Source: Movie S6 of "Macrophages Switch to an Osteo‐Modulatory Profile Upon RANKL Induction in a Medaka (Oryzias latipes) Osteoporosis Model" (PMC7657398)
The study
The authors use live transgenic medaka in which a heat-shock switches on RANKL, a signal that induces ectopic osteoclasts (bone-resorbing cells), and follow macrophages and osteoclasts by confocal time-lapse.

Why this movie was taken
It is the macrophage-depletion arm; a companion movie shows an embryo injected with control Lipo-PBS. Embryos were injected intravenously with lipo-clodronate at 9 days post fertilization to ablate macrophages, heat-shocked at 10 days, and imaged from 1 day after heat-shock. Red is mpeg1:mCherry-F (macrophages, membrane-targeted); green is ctsk:GFP (osteoclast reporter). The RANKL transgene also carries CFP, not evidently displayed. A grey background, probably transmitted light, is in the first frame but not the last. Single panel; labels mark VC (vertebral column) and AGM (aorta-gonad-mesonephros). The paper does not identify the large red bodies or green band at the top. Clock hh:mm, 00:00 to 05:30, 23 frames, so about 15 min apart. Scale bar 50 µm.

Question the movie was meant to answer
In a macrophage-depleted, RANKL-induced embryo, what do red and green cells do around the vertebral column over these hours?

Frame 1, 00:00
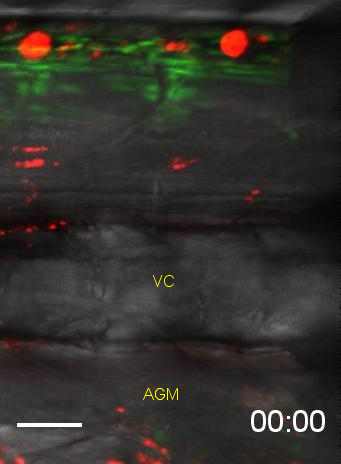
Two connected populations are at work around this medaka backbone. Macrophages patrol the tissue and clear debris, and in teleosts, as in mammals, myeloid cells of this lineage can become bone-resorbing osteoclasts when RANKL engages their receptor RANK. Heat-shock switched RANKL on a day earlier. Clodronate liposomes, which kill the phagocytes that engulf them, were injected the day before that, so the experiment probes what happens when the induction signal is present but macrophages, as possible progenitors or helpers, have been reduced.

Depletion looks strong at the column but incomplete elsewhere. In the companion Lipo-PBS embryo, mpeg1-positive cells already crowd the column at this stage and some beside them carry ctsk:GFP. Here the column's face is nearly empty of both. Scattered mpeg1-positive cells or fragments remain between the back and the column, along part of the column's margins, and below the AGM. Many are punctate, which could mean dying cells, engulfed debris or thin slices of living ones; one frame cannot tell. The dorsal streaks in the ctsk channel probably reflect non-osteoclast expression or autofluorescence in skin or connective tissue, since the control has the same band. The two smooth, roughly 20 µm round bodies at the dorsal margin also have counterparts there. They are probably autofluorescent pigment cells, as medaka leucophores fluoresce (PMC7593555), though the paper does not identify them.

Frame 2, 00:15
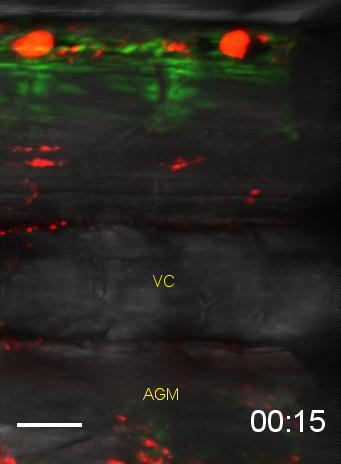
Some of the mpeg1-positive cells that survived clodronate are alive and probing their surroundings. Between the back and the column, one of the paired cells has drawn into a spindle with fine processes at both ends, while its neighbour has redistributed into a beaded strand. Farther along, another cell has lengthened at both tips. All three stretch along the body axis, probably squeezing between muscle fibres by actin-driven protrusion. The puncta along the column's margins barely move, so they could be debris or sessile cells, and a general shift of the tissue is unlikely. More mpeg1 signal appears below the AGM, through arrival or a change in depth.

The large dorsal bodies are not fixed spheres: one has elongated and the other become angular, with dark patches now beside it. Dispersing pigment in leucophores and melanophores would fit, but motile macrophages are not excluded.

The ctsk pattern is stable, and no osteoclast is evident on the column.

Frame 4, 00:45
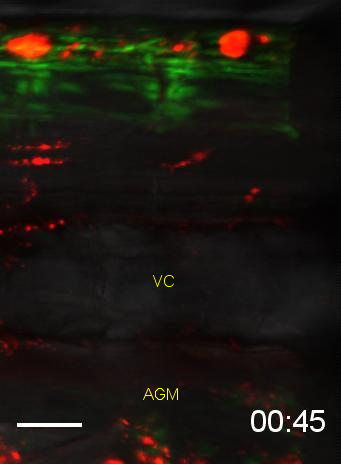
One surviving macrophage signal is now dividing its mass between two places rather than only probing. In the spindle-shaped cell midway along the space between back and column, a second swelling has formed roughly 15 µm away at the dorsal end, where there had been only a thin process. That end held about 15% of the mpeg1 signal at 00:15 and nearly half by 00:30, while the total hardly changed. The original swelling keeps the other half and stays near its place. One cell could have pushed membrane and cytoplasm into a protrusion already laid down, or two overlapping macrophages could have slid partly apart; these frames do not separate the two.

The paired cells hold position. Their bodies stay put while one grows a small fork at its tip, which fits tissue surveillance without travel. The puncta along the column hardly move, still leaving sessile cells or debris as options.

One large dorsal body stretched out, then drew back within 15 minutes. This reversible change suits pigment redistribution or cell contractility and does not settle its identity.

The ctsk pattern is essentially unchanged, with no osteoclast evident on the column, so these macrophage movements are not accompanied by visible osteoclast formation.

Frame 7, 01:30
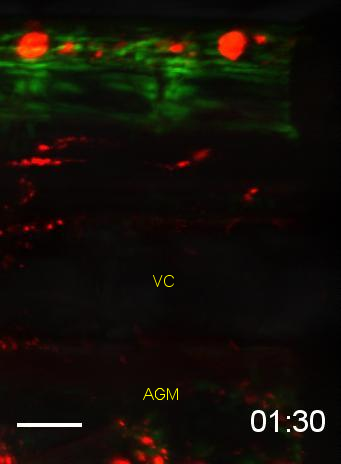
One of the paired macrophages between back and column has polarised, a step that usually precedes migration. By 01:15 it had withdrawn the process on one side, roughly 20 µm of it. On the other, the small fork lengthened by at least 10 µm into a beaded branch angling dorsally, while the body stayed put. Myosin-driven retraction of one side and actin-driven growth of the other would produce this. Its neighbour keeps its shape, so the cue is probably local or the behaviour intrinsic, not a shift of the tissue.

The midway cell has stalled, apart from a faint tip put out briefly around 01:00. Its two swellings remain about 13 µm apart, each with roughly half of the mpeg1 signal; the rear one has only become more compact. Nothing shows material passing back from one to the other, so a single anchored cell and two touching cells both remain possible.

The other large dorsal body rounded up by 01:00, with its identity still open. No ctsk-positive cell appears on the column; the fading of transmitted light there does not account for that absence.

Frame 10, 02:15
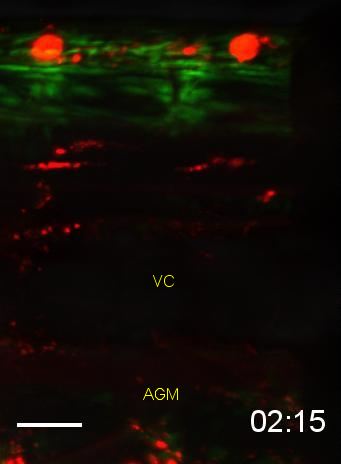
The midway macrophage has resumed extending, so its earlier stall was temporary. Relative to the surrounding tissue, its leading end gained about 20 µm, nearly all by 02:00, and swung from a dorsal slant to run along the body axis. The rear stayed in place, leaving a longer beaded cell. Actin-driven growth without rear release would explain this, perhaps with muscle fibres steering the tip, though the fibres are not visible.

All of the tissue, from dorsal ctsk streaks to cells below the AGM, moved together by about 10–13 µm, probably through growth or settling of the embryo. This shared displacement is not migration. Discounting it, the paired macrophages and column puncta stayed put, so the polarisation seen at 01:30 has not led to travel.

One small body beside a large dorsal one drew close enough to touch it; both remain unidentified. No ctsk-positive osteoclast is evident on the column, despite continued activity in a surviving macrophage.

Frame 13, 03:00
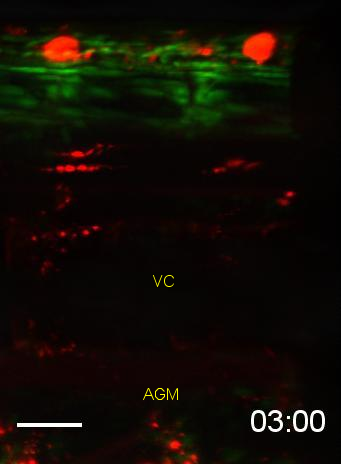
Two surviving macrophages are changing which end they extend from, while neither makes sustained progress. The midway cell held its long, beaded form until 02:45, then within 15 minutes shortened from about 60 to 40 µm. Its leading part did most of this: the front swelling fell back by roughly 10–15 µm towards the rear one, which stayed in place while only its thin tip drew in. The earlier extension was therefore abandoned rather than used to advance. Actomyosin retraction of the front would explain it in one cell, and so would one cell backing up against another. The upper paired cell pulled its dorsal branch in slightly, narrowing it to a thin strand, and grew a process of roughly 10–15 µm from the side it had cleared by 01:15. Its body stayed put in the tissue, so that polarisation was probably one swing of stationary surveillance. Its neighbour's rod broke into a row of swellings, perhaps from membrane redistribution; early clodronate damage is possible.

The shared tissue drift continued, by about 13 µm, carrying the column puncta without rearranging them. The small dorsal body's contact with its large neighbour was transient. No ctsk-positive osteoclast is evident on the column.

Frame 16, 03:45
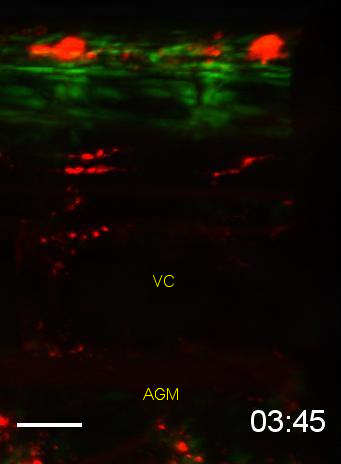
One surviving macrophage is dropping out of view while another starts a new cycle of extension. A small two-lobed mpeg1-positive cell, which had held its place just dorsal to the column near the border of the imaged tissue, lost its upper lobe by 03:15 and most of the other by 03:30. Only a dim trace remains. It may have moved deeper or sideways out of the imaged volume, or died late from clodronate; the frames do not decide.

The midway cell kept shortening until 03:15, to about 30 µm, then stretched back to nearly 50 µm by 03:45 along a dorsal slant. Most mpeg1 signal now sits toward the dorsal end, trailing a thin, bead-tipped tail. Once the shared drift of about 7 µm is discounted, its centre has barely moved, so protrusion and retraction have alternated without travel.

The lower paired macrophage has merged its row of swellings into two thicker segments and pulled in a side process, a reversal that favours membrane or cytoplasmic redistribution over clodronate damage. Its upper neighbour has gathered signal into a second swelling without moving its body.

One large dorsal body gained a lobe of roughly 15 µm, mainly after 03:15. The column puncta keep their arrangement, and no ctsk-positive osteoclast is evident there.

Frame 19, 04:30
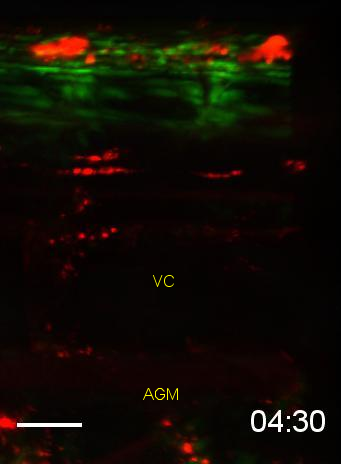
The midway macrophage has come apart into two mpeg1-positive units that move independently. A gap of about 10 µm opened between its dorsal swelling and tail by 04:00, then widened to about 25 µm by 04:15. Discounting roughly 6 µm of shared drift, the dorsal unit travelled about 30 µm along the body axis. By 04:30 it lay at the border of the imaged tissue, so its compact, lobed shape may be only the part still in view. The tail stayed near its place until 04:15, withdrew its forked end and grew a fine process the opposite way, lengthening from about 20 to 35 µm.

Such activity on both sides fits two macrophages that had been touching, as the two lasting swellings since 00:30 also suggest; the lengthening and shortening in between would then be one cell moving along and back against the other. Division is possible, though no clear rounding preceded it; a shed fragment or an undetectably thin bridge also remains possible.

The paired macrophages reshape in place, and one dorsal body sends out a lobe. The two-lobed cell near the column is no longer seen. No ctsk-positive osteoclast is evident on the column.

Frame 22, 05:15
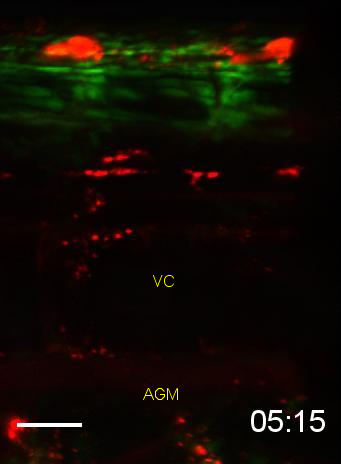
The former tail unit left by the midway separation is now crawling on its own, so two separate macrophages fit better than one cell and a passive fragment, though a motile fragment is still possible. Discounting about 10 µm of shared drift, it travelled roughly 25 µm toward the paired macrophages, about two thirds of it by 04:45 and the rest by 05:00. It then stopped, gathered into two thick swellings and grew a ventral process of about 10 µm by 05:15. Actin-driven protrusion with rear release, then a pause to probe a new direction, would explain this.

The dorsal unit had only a sliver left in view by 04:45, at the border of the imaged tissue, so it probably passed partly out of the field rather than disappearing. A spindle at that border by 05:00 moved back inward by 05:15, brightening as more of it came into view. It could be the same cell reversing or another entering.

The upper paired macrophage withdrew the process grown by 03:00, then extended its opposite branch by over 10 µm, mainly after 05:00. Its body stayed put, supporting stationary surveillance. The column puncta keep their arrangement, and no ctsk-positive osteoclast is evident there.

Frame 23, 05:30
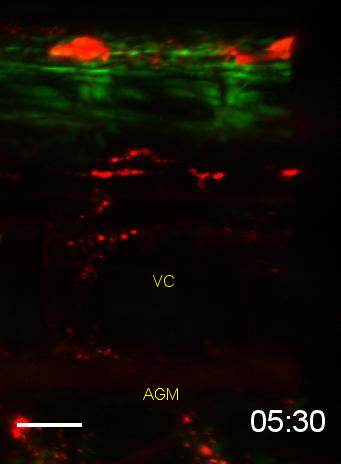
The upper paired macrophage is committing more of itself to its branch. Discounting about 4–5 µm of shared drift, the tip advanced nearly 20 µm in 15 minutes, bending down into the space between it and the former tail unit. Much of the mpeg1 signal has shifted from the body to the branch's bend, while the rear has barely moved. Actin-driven extension followed by membrane or cytoplasmic flow would explain this. It could be the start of migration, but earlier branches withdrew, so another surveillance swing is as likely. The gap to the former tail unit has narrowed to under 10 µm, without visible contact.

That unit holds its place and its ventral process, extending its pause. The lower paired cell also stays put. The spindle near the border of the imaged tissue has crept a few micrometres farther inward.

The column puncta keep their arrangement, and the movie ends without an evident ctsk-positive osteoclast on the column. In the Lipo-PBS companion, ctsk-positive cells sit among abundant mpeg1 cells on the column at this time. The contrast fits macrophages supplying or helping osteoclasts, but one embryo per arm, the surviving cells and the short window keep it from being proof.

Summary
RANKL normally drives myeloid cells towards bone-resorbing osteoclasts, while macrophages survey tissue and clear debris. Here clodronate was given before RANKL induction. Macrophages are sparse at the column, but some survived. From 00:00 to 05:30, surviving mpeg1-positive cells between back and column extended and withdrew processes along the body axis, probably by alternating actin-driven protrusion and actomyosin contraction.

The paired cells mostly surveyed in place. By 05:30 the upper one had shifted much of its mpeg1 signal into an advancing branch, with its rear still behind. The midway cell showed two swellings from 00:30; the front one advanced and fell back, then parted from the rear one by 04:00–04:15, so they were probably two touching cells. The rear unit then crawled about 25 µm by 05:00, while the front one reached the border of the imaged tissue. A two-lobed cell just dorsal to the column faded from view between 03:00 and 04:00.

The tissue as a whole drifted about 50 µm, nearly all after 01:30, which is not migration. Puncta along the column kept their arrangement as it moved. Dorsal ctsk streaks persisted, but no ctsk-positive osteoclast became evident on the column.

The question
The movie answers the descriptive question. Remaining mpeg1-positive cells stay active dorsal to the column (00:45, 03:00, 04:30, 05:30), but none is seen to travel onto it, and the puncta there do not rearrange. The ctsk-channel signal stays in the dorsal band, with faint patches below the AGM, and no osteoclast is evident on the column at any time.

The Lipo-PBS embryo differs clearly: mpeg1 cells crowd its column, covering roughly 7–9% of it at a brightness reached by under 0.5% here, and ctsk-positive cells sit there from the start and brighten. The dorsal band is similarly bright in both, so display settings alone do not explain the missing osteoclasts.

This is consistent with macrophages being needed for osteoclast formation or recruitment, but does not show it. These are single embryos, some cells survived, and RANKL induction is not evident in the displayed channels. Dim or out-of-plane osteoclasts could be missed.

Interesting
First, surviving cells differ in behaviour: some survey in place, while the two former midway units travel. Survivors may have escaped liposome uptake because they lie outside vessels. Motility is clear; the reason is a guess. Fluorescent liposomes would show which cells took up the drug. In the companion movie without RANKL, macrophage tracks in this region also run along the body axis, so axis-aligned movement needs neither treatment.

Second, mpeg1 puncta on the column stay fixed relative to each other, some in a rough dorsal–ventral line across it. They could be sessile macrophages, debris from dead ones, or material along an arch or vessel. The stability is well supported, the identity is not. Bone and vessel labels, with a cell-death marker, would separate these.

Third, the large dorsal bodies change from round to lobed. Pigment cells seem likelier than macrophages, with moderate confidence: similar bodies change shape in the control, and medaka leucophores fluoresce (PMC7593555). Near the edge of the imaged area, the late straight-sided shape of one is probably clipping. Imaging non-transgenic siblings, spectral scans and pigment mutants would test this.

